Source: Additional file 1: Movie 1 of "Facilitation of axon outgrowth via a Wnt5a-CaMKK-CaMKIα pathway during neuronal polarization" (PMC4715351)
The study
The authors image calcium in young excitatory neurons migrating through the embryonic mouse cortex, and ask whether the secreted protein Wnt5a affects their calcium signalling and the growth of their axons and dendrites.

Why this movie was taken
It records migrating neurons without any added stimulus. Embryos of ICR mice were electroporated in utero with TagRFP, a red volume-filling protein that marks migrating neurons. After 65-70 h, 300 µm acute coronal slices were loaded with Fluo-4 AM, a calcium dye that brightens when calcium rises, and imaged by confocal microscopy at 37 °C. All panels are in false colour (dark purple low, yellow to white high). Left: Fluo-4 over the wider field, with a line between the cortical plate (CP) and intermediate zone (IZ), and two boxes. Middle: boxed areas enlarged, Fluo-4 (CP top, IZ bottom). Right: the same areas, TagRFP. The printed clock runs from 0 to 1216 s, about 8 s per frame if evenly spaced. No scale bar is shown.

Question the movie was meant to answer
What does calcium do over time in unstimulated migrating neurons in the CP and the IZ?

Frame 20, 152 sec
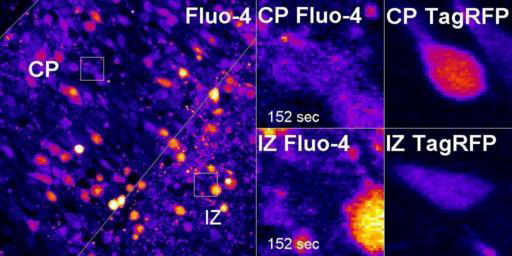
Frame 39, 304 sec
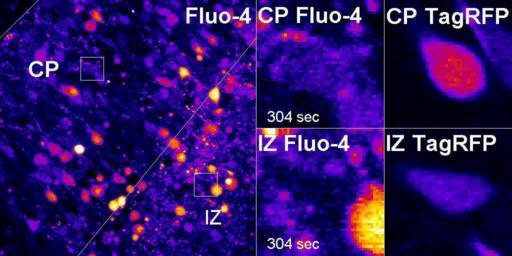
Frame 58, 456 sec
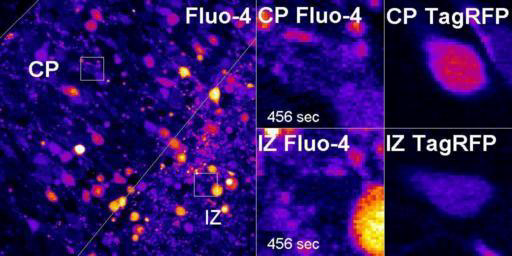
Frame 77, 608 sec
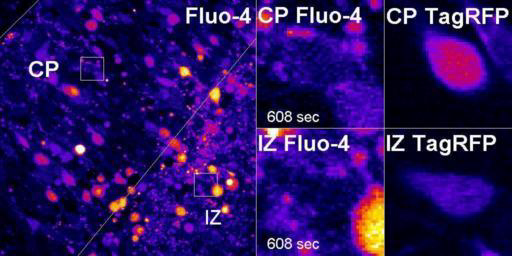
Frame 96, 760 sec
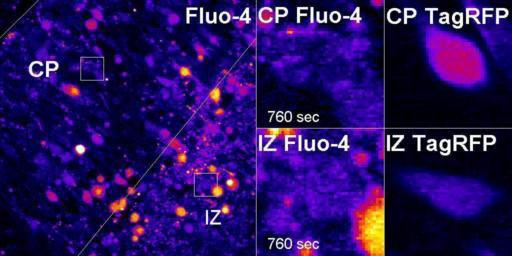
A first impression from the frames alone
Some local synchronous CP events appear to shift toward the IZ between consecutive frames. At 40-48, 200-208, 264-272, 640-648 and 1104-1112 s, the notes record cells nearer the IZ active in the second frame, by about one to three cell widths. A repeated direction would suggest polarised recruitment, from more superficial (probably more settled) neurons toward later arrivals. Local coupling, transmitter release or radial processes could carry it (inference). Each case rests on two 8 s frames, and the 1008-1016 s event does not move.

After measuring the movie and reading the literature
Staggered calcium bursts, inward direction not shown
In one unstimulated slice of embryonic mouse cortex, 5 of 13 bursts of calcium in groups of neighbouring young neurons reached a second subgroup one 8-second frame later, but only one of the five ran straight inward from the brain surface, so the proposed inward spread is not established and a scanning artefact is not fully excluded.

Three tests this claim needs cannot be run on these files: faster imaging, blockers, and a check of scan direction. No second slice shows group events. With that said first, here is what one slice shows.

Young cortical plate (CP) neurons here do not only flicker singly. Neighbours, with a haze of processes around them, brighten together for one or two 8 s frames. The first reader proposed that some events move from the surface towards the intermediate zone (IZ). I tested shift and direction separately.

The shift is partly real. In 5 of 13 multi-cell events (frames 6, 19, 34, 81, 139) a second subgroup peaked one frame after the first. Four are the reader's; 19/20 is new, and the claimed shift at 200-208 s is absent (0 of 10 cells late). The other 8 events are single-step. In the superficial patch, lower cells followed upper cells by one frame 4 times, joined them 3 times and never preceded them by one frame; chance timing predicts 0.66 followings (p=.007, groups chosen after seeing the data).

The direction is not established. One event (34) runs straight along the pia-IZ axis, three lie 50-59 degrees off it, and one (19) goes slightly towards the pia. Over five events the inward component is 22±9 px (p=.07) and the sideways component 32±9 px (p=.03), with no significant difference between them (p=.58). Late cells recur, so even five is generous. Lag-one pairs outside these events are few (9) and point the other way.

The most serious artefact is a slow raster cutting a synchronous event. Late cells are lower in the image in 5 of 5 events, and only 10 of 214 early/late pairs break a horizontal cut. Against it stand acquisition at 0.5 fps, figure traces that look finer than 8 s, five cells already half risen in event 34, and a near-vertical dividing line in event 34, with early and late pixels side by side in event 19. For 6, 81 and 139 it is not excluded.

My reading, at about 65%, is that adjacent CP subgroups were recruited seconds apart by variable routes. Whether one triggers the other is untested, and the maturity gradient is unsupported.

The paper plots single cells only (Fig. 1c) and, in the passages read, never mentions group events. The nearest paper opened, PMC6207746, already reports clustered spontaneous activity and small waves in embryonic mouse cortex; a radial-activity paper it cites could not be opened. What is left is a modest new case from one slice; Movie 2 before Wnt5a has no comparable events.

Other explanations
1. Slow scan cutting a synchronous event (bottom-to-top raster), about 15-20%; the most serious artefact, not excluded for 6, 81 and 139. For: late cells are lower in 5 of 5 events (AUC for image-down 0.87-1.0); only 10 of 214 early/late pairs break a horizontal cut, 9 of them in event 34 and 1 in event 19; lag -1 count is 0. Against: Methods give 0.5 fps, i.e. 2 s per frame, and Fig. 1c traces look sampled more finely than 8 s (by eye), so the patch would be crossed in about 0.6 s, too short to cut 5 of 13 events by chance (inference); the split shapes in 34 and 19; an ordinary top-to-bottom scan would bias the other way. Scan direction is not stated and was not measured.

2. Polarised pia-to-IZ recruitment (first reader), about 10%. For: radial component positive in 4 of 5; event 34 purely radial; pooled lag-1 pairs average +12 px radial (but they also average +17 px tangential and are dominated by the same five events, and that null breaks up co-firing, so its p is not usable). Against: n=5 gives p=.07; event 19 is negative; directions run from 0 to 102 deg; 8 of 13 events show no order.

3. Chance adjacency of independent events, about 5%. Against: 4 lag-1 followings where 0.66 is expected (p=.007, post hoc).

4. Same onset, different decay, under 5%. Explains 26/27, not late cells at zero in the first frame.

5. Drift, focus, bleaching or display scaling, under 2%: drift is at most 2 px in 153 frames and changes are cell-specific and reverse in 1-2 frames.

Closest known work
Nearest: PMC6207746 (opened), in vivo Fluo-4 imaging of E14-15 mouse cortex. It reports sporadic and clustered spontaneous transients, 5 propagating waves of 10-14 cells (58±25 µm/s, about 98 µm) and a wave spreading towards the CP from a vessel, with gap junctions suggested. Same: local co-active clusters with limited spread. Different: in vivo, younger, marginal zone, direction set by vessels. Left as new: only that 5 of 13 group events in one older CP slice spread over two 8 s frames, with partly recurring late cells.

PMC4877528 (opened), review: spontaneous correlated TTX-sensitive transients in mouse slices from E16 (citing Corlew 2004) and gap-junction dependence of late embryonic synchrony; no CP-to-IZ order in the passages read.

PMC4701926 (opened): laser-evoked, ATP-receptor-dependent waves in embryonic CP; evoked, not spontaneous.

PMC10455361 (opened): Cajal-Retzius and projection neuron calcium; no correlated spiking between the two was identified.

PMC8884360 (opened), review: transient frequency differs by zone; no wave order in the passages read.

Rash 2016, 'Bidirectional radial Ca(2+) activity', is in the reference list of PMC6207746. Two searches did not return it, so it was not read; it bears directly on radial spread and could make this less new.

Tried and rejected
- Claim that spread is mainly tangential: dropped; tangential versus radial p=.58 over 5 events.
- Single-cell permutation p values treat clustered cells as independent; kept only as description.
- Row-step search for scan cuts: top hits were bright cells and debris, uninformative.
- Late cells reach 0.58 of their own maximum elsewhere in the second frame against 0.22 for early cells (p=7e-8): largely built into the definition of late, and a slow raster would also give part of it, so not used as evidence.
- Single scan-axis test: image-down separates early from late in all 5 events, so this test came out in favour of a raster.
- Pixels behind the CP label (y60-80, x25-58) were masked in a check.
- Positive control: a depth-onset measure finds a pia-to-IZ delay in Movie 2 after Wnt5a (175 spots, rho 0.50, p=3e-12). It may be bath diffusion.
- Not run: faster imaging, blockers, scan-direction check; impossible from these files.

